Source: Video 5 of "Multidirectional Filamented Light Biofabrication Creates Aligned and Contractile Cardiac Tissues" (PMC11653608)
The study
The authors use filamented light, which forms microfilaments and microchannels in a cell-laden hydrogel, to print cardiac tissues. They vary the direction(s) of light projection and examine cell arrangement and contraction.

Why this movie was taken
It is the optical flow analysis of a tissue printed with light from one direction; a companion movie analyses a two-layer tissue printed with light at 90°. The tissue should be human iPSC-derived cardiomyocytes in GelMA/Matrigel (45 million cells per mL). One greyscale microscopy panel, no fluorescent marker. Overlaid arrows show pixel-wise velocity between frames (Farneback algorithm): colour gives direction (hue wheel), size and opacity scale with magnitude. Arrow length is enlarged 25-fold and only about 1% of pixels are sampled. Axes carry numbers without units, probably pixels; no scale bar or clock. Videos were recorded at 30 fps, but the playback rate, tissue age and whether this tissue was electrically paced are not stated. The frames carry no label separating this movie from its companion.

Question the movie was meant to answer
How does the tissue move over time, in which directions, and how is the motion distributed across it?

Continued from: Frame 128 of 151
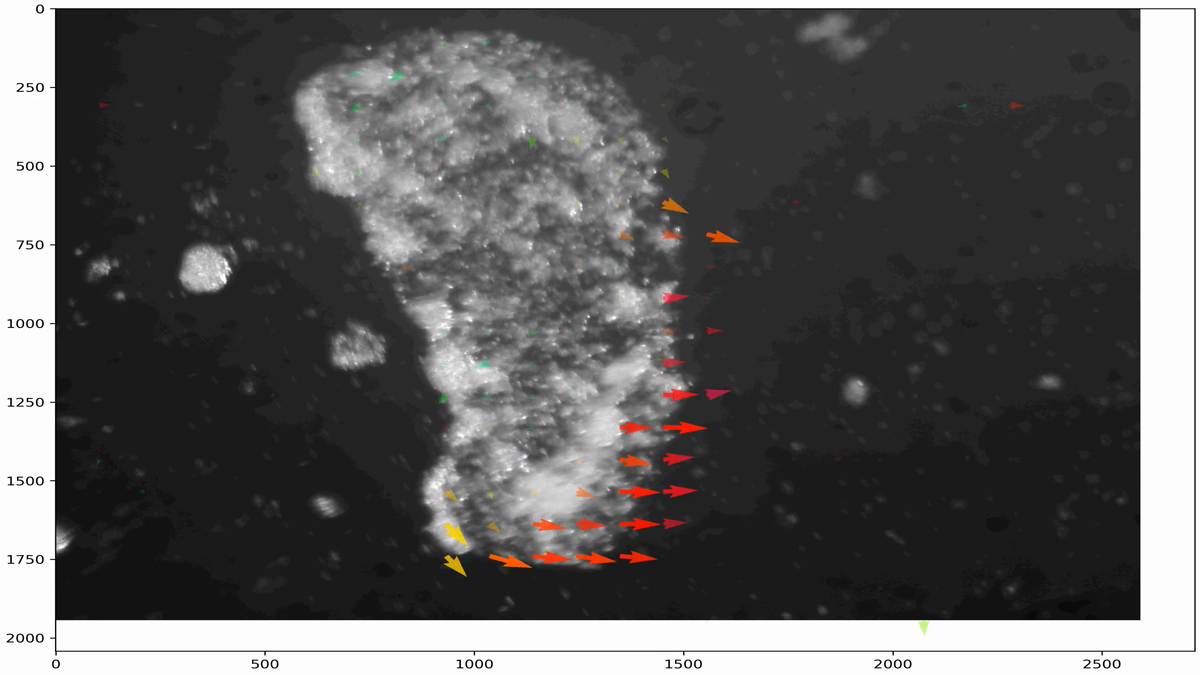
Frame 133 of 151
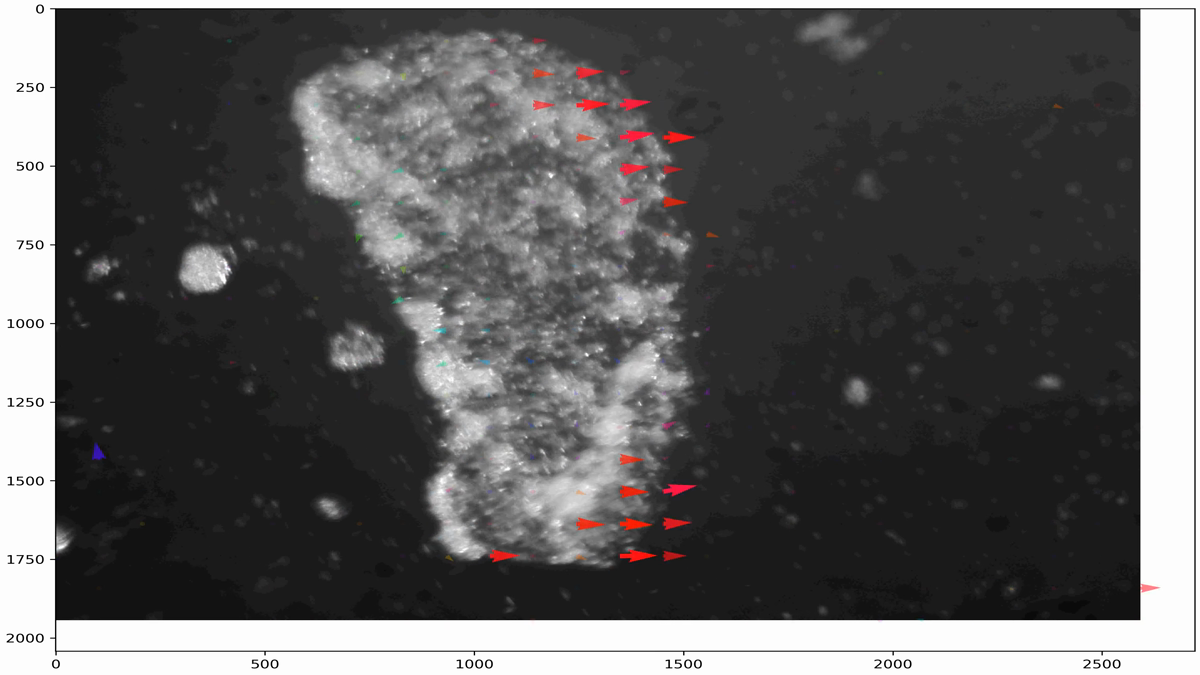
The tissue's relaxation crosses from the far flank to the near side, then moves to both ends. The near shoulder and near mid-length begin returning outward at the start of this interval, so near-side cells were holding tension only briefly, and the firmer attachment I suggested is less likely to explain their stillness. As far mid-length stops, the middle widens from the near side instead, and by the end it has regained nearly all the width it had lost at peak contraction.

The mid-length return spreads across most of the width, fading toward the dense far-side patches. Its arrows swell and then vanish near the end of the interval, but the cells' displacement falls steadily through those frames, so it is a continuous recoil and does not show force being lost all at once. Calcium clearance and elastic return of the gel probably proceed together here.

The crown and far shoulder join late, as before, while the narrow end's near corner settles first. Crosswise motion dominates by the end, although the near shoulder still creeps toward the narrow end.

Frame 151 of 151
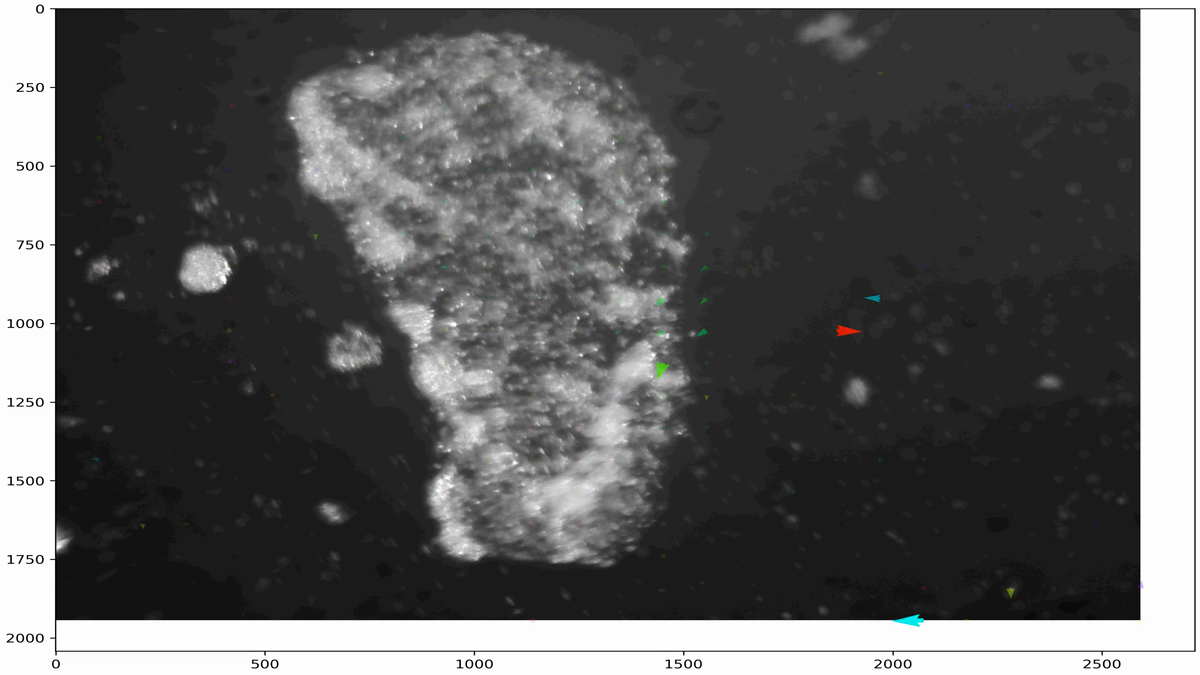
The tissue finishes its fourth relaxation, rests, and may be starting a fifth contraction. The crown, far shoulder and narrow end stop within three frames, while the near shoulder returns obliquely outward and toward the narrow end, its largest lengthwise motion of this release. A faint drift toward the near side then crosses mid-length, with the far flank easing inward, probably a slow viscoelastic adjustment of gel and cells after overshoot.

About ten frames of near-stillness follow, consistent with low diastolic tension. In the last frame a few faint arrows at far mid-length, beside the dense patch, point inward and toward the narrow end. The cells there have not yet moved measurably, and isolated arrows outside the tissue are noise of similar size. However, this cluster matches the site of earlier onsets and falls 32 frames after the last one, so it is probably the first sign of the next stroke.

The repeated site fits a fixed early-activated, stronger or more compliant region. The tissue beats rhythmically, with staged, mainly crosswise motion plus bending and shear. Whether this follows the printed filaments cannot be read without the light axis or cell alignment.

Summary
The tissue is a block of coupled human iPSC-derived cardiomyocytes in soft gel. In such cells, calcium-triggered sarcomere shortening generates force, and the strained gel and neighbouring cells recoil as force falls. This movie shows only motion. It opens near a contraction-to-relaxation handover. New contractions begin at frames 25, 56, 88 and 119, with a probable fifth at 151. The interval of 31–32 frames is roughly one second if playback matches 30 fps. Pacing and spontaneous rhythm cannot be separated.

Each beat is staged. The far flank, crown margins and narrow interior pull inward first, the narrow end swings toward the near side, and the near shoulder pulls obliquely last (25–29, 56–62, 88–94, 119–126). The middle is narrowest four to six frames after onset, the broad end a few frames later. The far flank and narrow end recoil first, then the near flank, while the crown, far shoulder and near shoulder finish late (30–40, 62–71, 94–103, 126–136). The middle overshoots slightly toward the far side and eases back before a near-still diastole.

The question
The tissue moves rhythmically and mainly crosswise, but not uniformly. At peak the middle narrows by about 15% and the broad end by about 7%, while length from crown to narrow end changes by less than 1%. Oblique near-shoulder pull, opposite swing of the narrow end and crown motion add bending and shear (59, 91, 124–126). Motion concentrates at the flanks, narrow end and shoulders, while much of the broad interior moves less.

Arrow length is an uneven guide to speed. Frame 1 probably spans several frames' worth of motion, and the bursts at 68, 97 and 125 are not matched by comparable jumps in cell position, so they are not separate events. The movie clearly answers direction and distribution, but gives no calibrated speed. Whether motion follows printed filaments remains open because light axis and cell alignment are not visible.

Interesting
Onset recurs at far mid-length (56, 119, probably 151), with the far shoulder joining at once or within two frames. This could be an early-activated, stronger or softer region. I am fairly confident of the pattern, but not its cause: in iPSC-derived cardiomyocyte sheets the first contraction need not mark the first excitation, and pacing elsewhere moves it (PMC7511828). Voltage or calcium imaging alongside motion, with local stiffness mapping and a movable pacing electrode, would separate these.

Relaxation is staggered, with near mid-length returning after the far flank and the crown and shoulders later still. Calcium decline may differ regionally, or gel and attachment may delay recoil. The stagger is well supported; the cause is a guess. Calcium decay maps, and imposed stretch and release under blebbistatin, would distinguish active from passive delay.

A loose clump beside near mid-length is tugged toward the tissue and returns with every beat, though it looks separate, so moving medium or unseen strands probably couple them. A smaller clump near the narrow end drifts steadily toward it through the whole movie, while the large round clump stays put. Beating may stir the medium, but convection or settling is equally plausible for that drift. Tracer beads with and without contraction would test this.

